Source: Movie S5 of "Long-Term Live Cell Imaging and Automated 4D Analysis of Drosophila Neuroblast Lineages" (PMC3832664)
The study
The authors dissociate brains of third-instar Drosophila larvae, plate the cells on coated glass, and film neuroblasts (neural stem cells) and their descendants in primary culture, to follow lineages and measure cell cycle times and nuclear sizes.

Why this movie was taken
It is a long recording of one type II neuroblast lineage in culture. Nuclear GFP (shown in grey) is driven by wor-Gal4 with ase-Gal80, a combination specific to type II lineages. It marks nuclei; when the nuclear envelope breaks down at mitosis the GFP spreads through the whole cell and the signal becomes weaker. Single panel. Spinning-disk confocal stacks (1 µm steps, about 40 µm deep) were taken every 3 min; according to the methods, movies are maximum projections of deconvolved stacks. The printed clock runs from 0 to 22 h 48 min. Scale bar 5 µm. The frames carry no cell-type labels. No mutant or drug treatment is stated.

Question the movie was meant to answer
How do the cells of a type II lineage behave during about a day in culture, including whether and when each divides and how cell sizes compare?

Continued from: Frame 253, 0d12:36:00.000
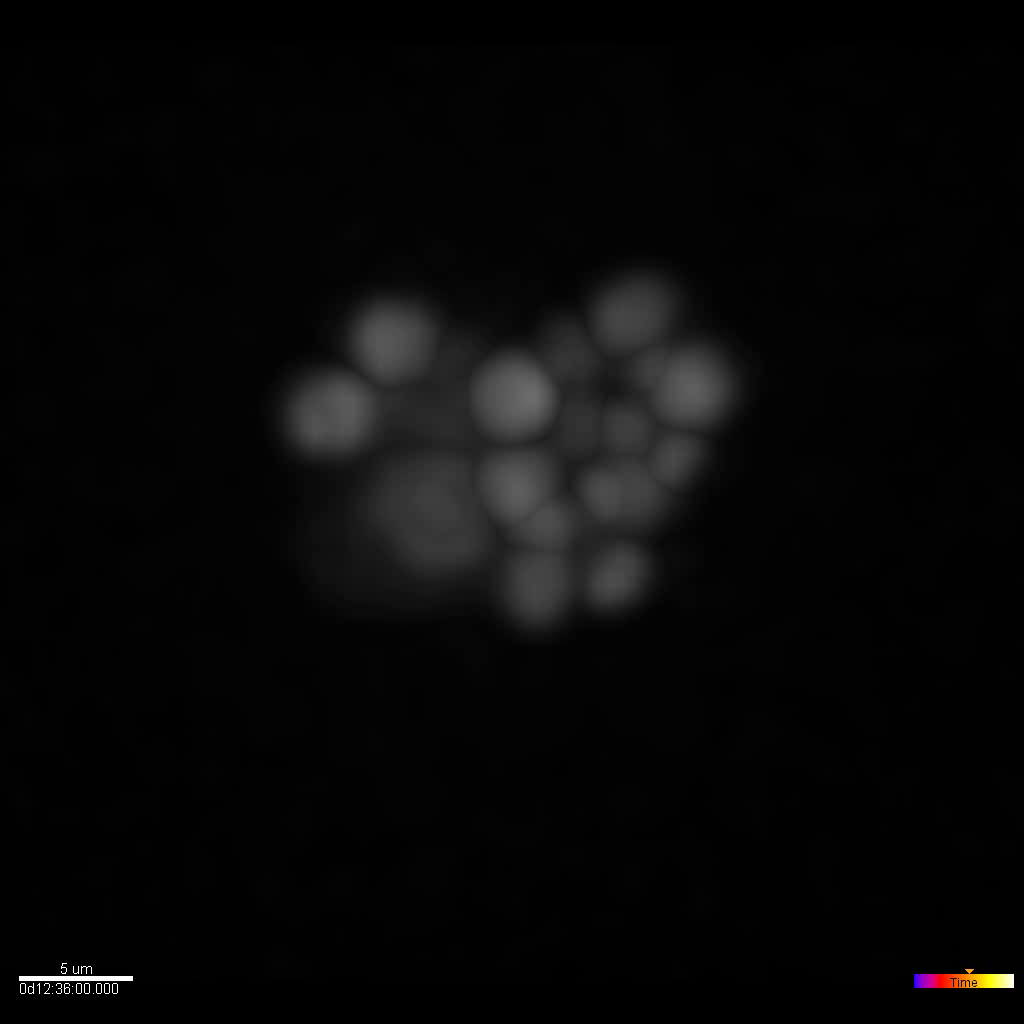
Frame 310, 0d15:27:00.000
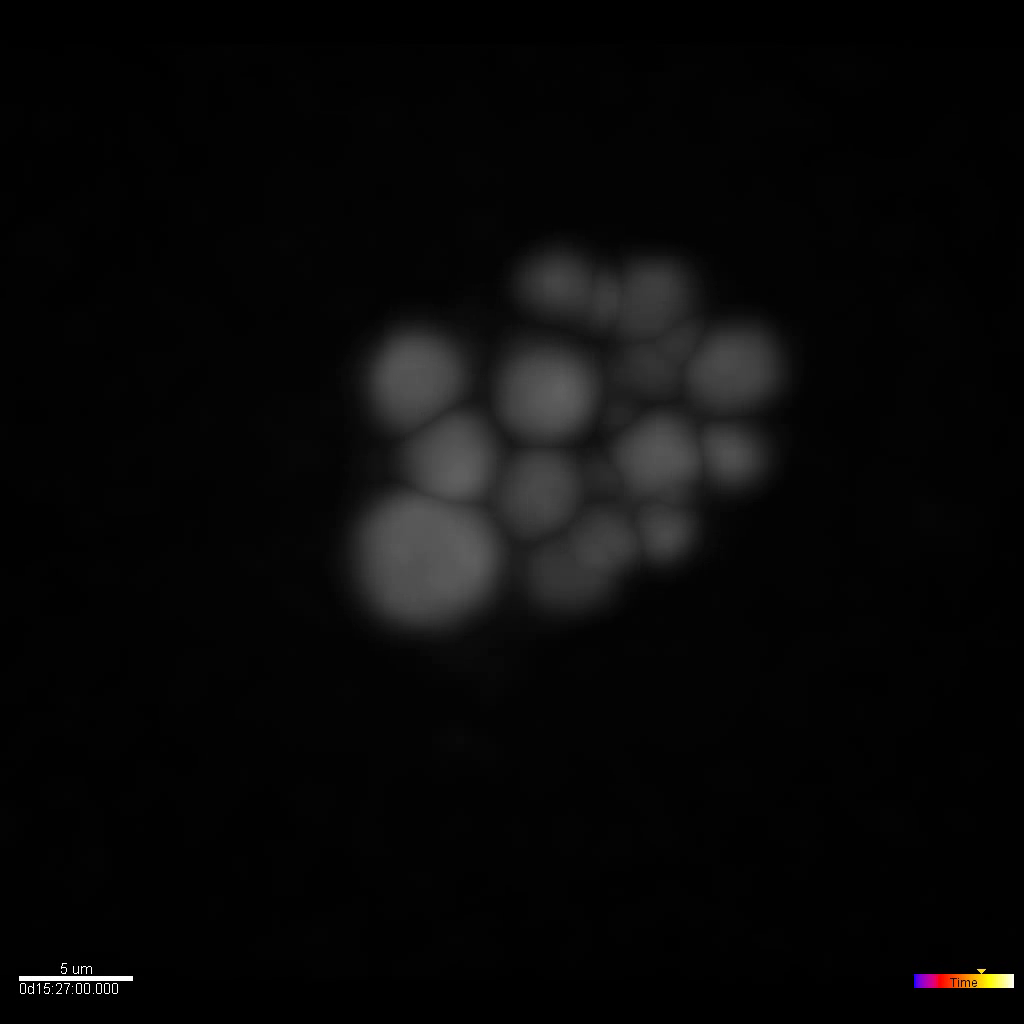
The lineage has become quieter. The neuroblast finished rebuilding its nucleus and has not divided again: its GFP was still partly cytoplasmic at 12 h 36 min, its nucleus was bright by 13 h 30 min, and it has stayed in interphase since. More than 4 h have passed since its last envelope breakdown, against 80–90 min in the first nine hours. Its nucleus holds at about 5.8–6.3 µm, as large as before its last mitosis but below the nearly 7 µm of the earliest cycles. Mitotic entry is therefore delayed in a cell that is not obviously still shrinking, perhaps by nutrient depletion, weak insulin/TOR signalling or light damage.

The progenitor that was diffuse at 12 h 36 min gave a compact nucleus on the cluster's outer side by 12 h 51 min and a broader one that refilled more slowly, an unequal outcome fitting an INP. The two bright cells nearest the neuroblast, probably its youngest daughters, keep intact nuclei about 4 µm across, consistent with immature INPs. They swing outward around 14 h, return, then press against the neuroblast, so contacts remain fluid. A small dim cell on the far side apparently lost its nuclear outline around 14 h 39 min and stayed diffuse until about 15 h, possibly a ganglion mother cell dividing.

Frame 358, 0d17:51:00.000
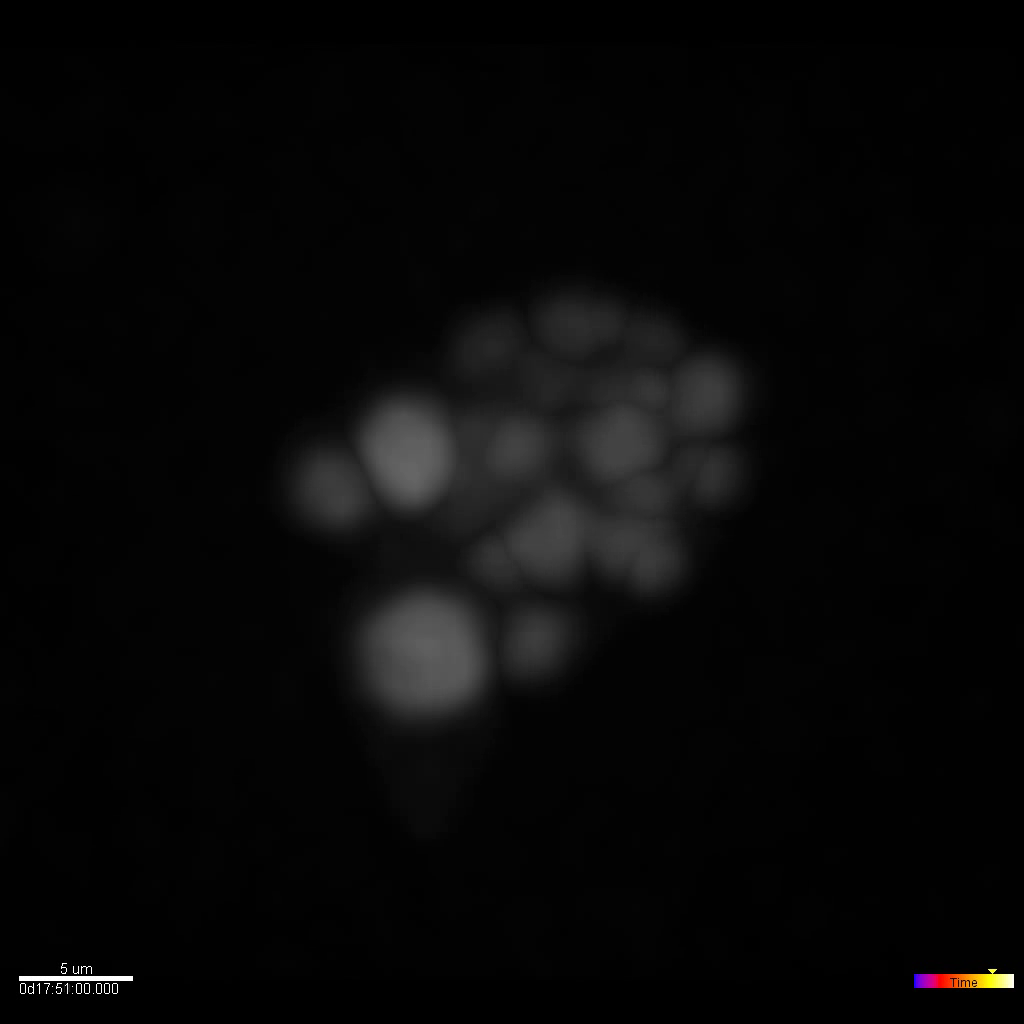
The lineage has not arrested: the neuroblast has divided asymmetrically again and several progeny are cycling. Its nucleus was intact at 15 h 54 min and breaking down at 15 h 57 min, about 4.7 h after the last breakdown. GFP filled a rounded cell, and at 16 h 18 min a ninth daughter separated on the cluster's outer side, so the polarity axis has probably turned further. A lengthened cycle, from falling nutrients, weaker growth signalling or light stress, fits better than arrest. The neuroblast later moved away and extended a tapered process.

A small far-side cell lost its envelope at 15 h 51 min and by 16 h 12 min had split into two similar small cells, the equal outcome expected of a ganglion mother cell. A cell beside the neuroblast, probably the older neighbour, was diffuse from 15 h 48 min. Two far-side progenitors followed, from about 16 h 21 min and 16 h 42 min. A bright central one, probably the fourth daughter, broke down at 17 h 18 min, over 7 h after its first mitosis. At 17 h 45 min one of the two long-waiting cells beside the neuroblast finally lost its envelope. If it is the seventh daughter, it waited over 8 h; even as the eighth, more than 6 h. Progenitor timing is therefore slowing along with the neuroblast's.

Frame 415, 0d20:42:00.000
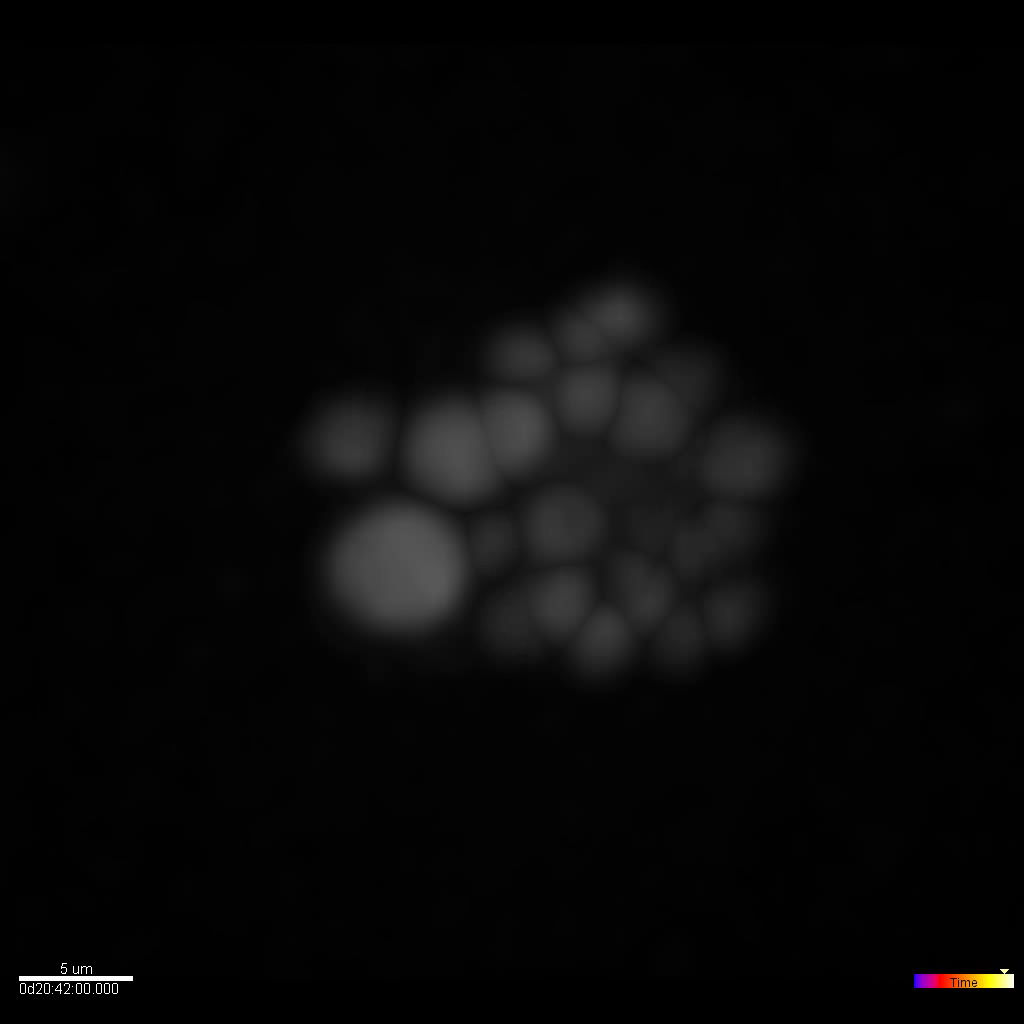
The neuroblast stays in a long interphase while smaller progenitors keep dividing. Its nucleus remains bright throughout and widens slightly from about 5.5 to 5.8 µm, 4¾ h after its last envelope breakdown. That already equals the previous interval, so the lengthened cycle persists, probably through reduced growth signalling, nutrient loss or light stress. Its tapered process was gone by 18 h 48 min as it drew back against the cluster, yet no mitosis followed. Process withdrawal therefore need not signal mitotic rounding, as I once suggested; changing adhesion or motility could cause it.

The cell that had just lost its envelope re-formed a bright nucleus by 18 h 03 min, supporting division, although its smaller product is hidden. Another central cell was diffuse from about 19 h 12 min to 19 h 40 min, with smaller, dim nuclei there later, and a faint diffuse patch now suggests a further mitosis; crowding obscures both outcomes.

The bright cell against the neuroblast still keeps its nucleus intact. It has waited there since before 12 h 30 min, so it is more than 9 h old without dividing, far beyond the 4½–6 h of the earlier daughters. Maturation or mitotic entry has slowed in it too. The ninth daughter sits apart on the outer side, also undivided.

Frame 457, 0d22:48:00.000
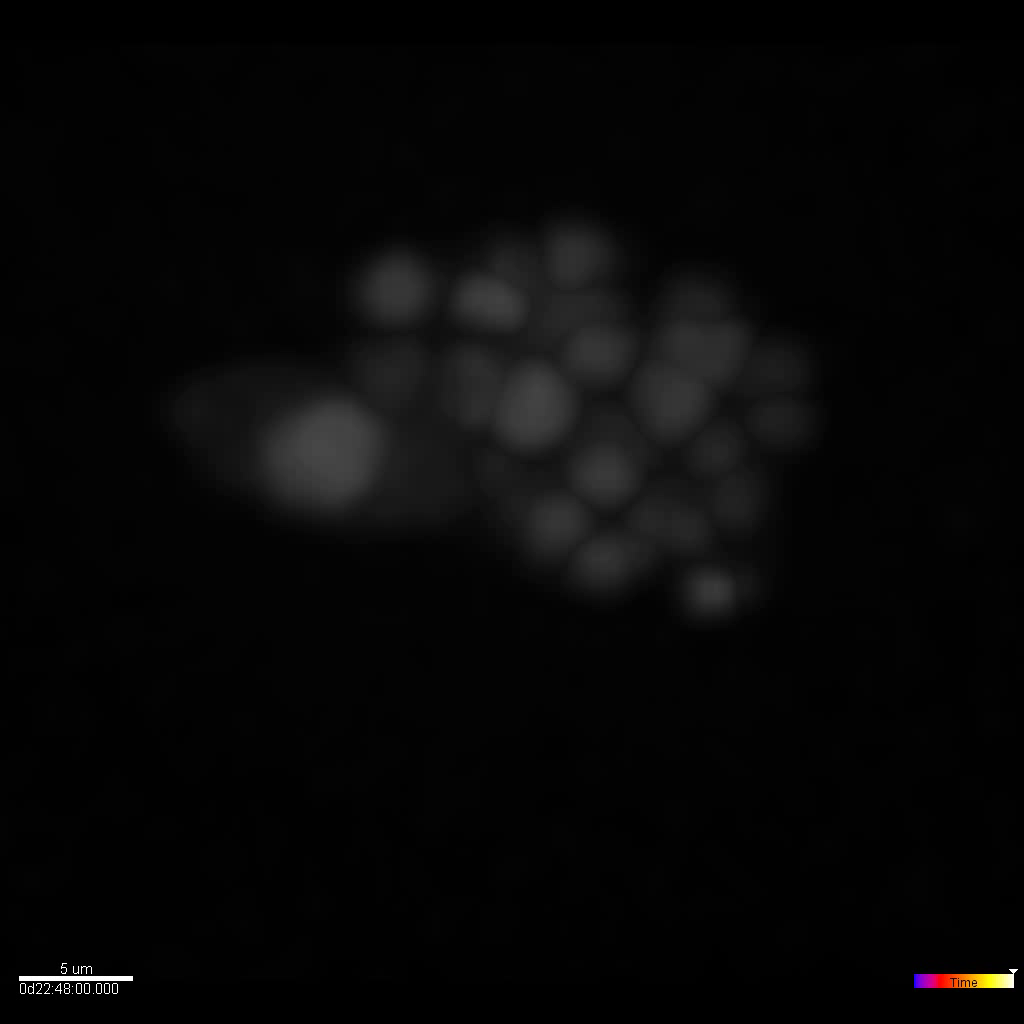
The neuroblast has divided once more, so even after a day without its niche it remains a slowly cycling stem cell. Its envelope broke down at 21 h 12 min, about 5¼ h after the previous breakdown, giving a rounded cell about 10 µm across. At 21 h 27 min it stretched, with a bulge toward the cluster, the shape of an asymmetric division. Its nucleus was faint by 21 h 57 min and clear by 22 h 12 min, so exit or import remains slow. Between 22 h 03 and 22 h 21 min a compact nucleus about 3 µm across showed between the neuroblast and the cluster. It is probably the new daughter's, but it overlaps other cells, so I cannot be sure. The neuroblast's nucleus is now about 5.3 µm, and its cytoplasm stretches to nearly 14 µm as it spreads again.

The bright cell beside it lost its envelope around 21 h 54 min. It was there long before the ninth daughter was born, so it waited at least 10½ h, about twice as long as the early daughters. One of its products re-formed a nucleus on the outer side by 22 h 30 min. The remaining small, mostly dim nuclei fit accumulating ganglion mother cells and differentiating progeny, but without fate markers that is inference.

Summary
A type II neuroblast renews itself while budding off small daughters. From other work, these mature into intermediate neural progenitors (INPs), which bud ganglion mother cells. Here the lineage did this without its niche, growing from two labelled nuclei to more than 20.

The neuroblast lost its nuclear envelope at about 0:48, 2:18, 3:48, 5:12, 6:30, 7:48 and 9:15, every 78–90 min. It then slowed, with further breakdowns at 11:15, 15:57 and 21:12: intervals of 2, 4.7 and 5.25 h. Each resolved division was asymmetric. Early mitotic cells were about 10–11 µm across.

The first five daughters first entered mitosis about 5.9, 5.1, 4.5, 4.75 and 4.5 h after birth, and the older neighbour at 7:03. The well-resolved divisions were unequal, fitting mature INPs. The first and second daughters and the older neighbour divided again after 2.5–2.7 h, the third after 3¾ h. Later the small cells slowed as well. Small-cell mitoses continued until about 22:00, including one small far-side cell that split equally near 16:10, as expected of a ganglion mother cell. Nuclear GFP dimmed, probably through dilution, reduced expression or bleaching. Nutrient loss, weaker growth signalling or light stress may explain the slowing.

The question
The movie answers the question well for the neuroblast, whose ten breakdowns are all visible, and for the daughters until about 12:12. The neuroblast divides asymmetrically every 78–90 min for nine hours, then ever more slowly; early daughters rest for 4½–6 h before dividing unequally. The 4:30 frame shows a neuroblast nucleus of about 6.5 µm beside 4 µm daughters that have not divided; at 7:39 the second daughter is in mitosis and the first daughter's bud has a nucleus of about 2.5 µm. Only nuclear size is measured in interphase; whole-cell size shows only at mitosis. The brief enlargement at 4:21 is a change in the view, not in the cells.

By 12:36 crowding obscures much individual kinship, and the 22:48 frame cannot reveal who produced whom, how often each INP divided, or the last neuroblast daughter with certainty. INP and ganglion mother cell identities are inferred.

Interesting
1. The neuroblast's nucleus shrinks before its cycle slows. Its diameter falls from about 7 µm to 5.9 µm by 9 h while it still divides every 78–90 min; only then do cycles lengthen to 5 h. I am fairly sure of this order. Sluggish regrowth between fast divisions could explain it, from culture decline or a programme like that of pupal neuroblasts, which shrink while cycling and then divide slowly after an ecdysone pulse [PMC5665480]. Refreshing medium, adding insulin, reducing light and blocking ecdysone signalling would separate these.

2. Maturation delay is steady, then stretches. Five daughters waited 4½–6 h, but of the two cells left waiting beside the neuroblast, one divided at 17:45, at least 6 h and probably over 8 h old, and the other at 21:54, at least 10½ h old. So the delay is not a fixed timer; it lengthens along with the neuroblast's cycle, suggesting a shared cause. Confidence is high for the early values and for the last wait being long, lower for exact late ages. Daughters isolated into fresh medium at different times, carrying Asense and Deadpan reporters, could test it.

3. INPs may bud toward relatives. The smaller product faced the cluster in several divisions, twice in the first daughter, so contact or a retained axis may orient polarity, but crowding or chance could explain this. Confidence is low. Membrane and aPKC markers in isolated versus paired INPs would test it.

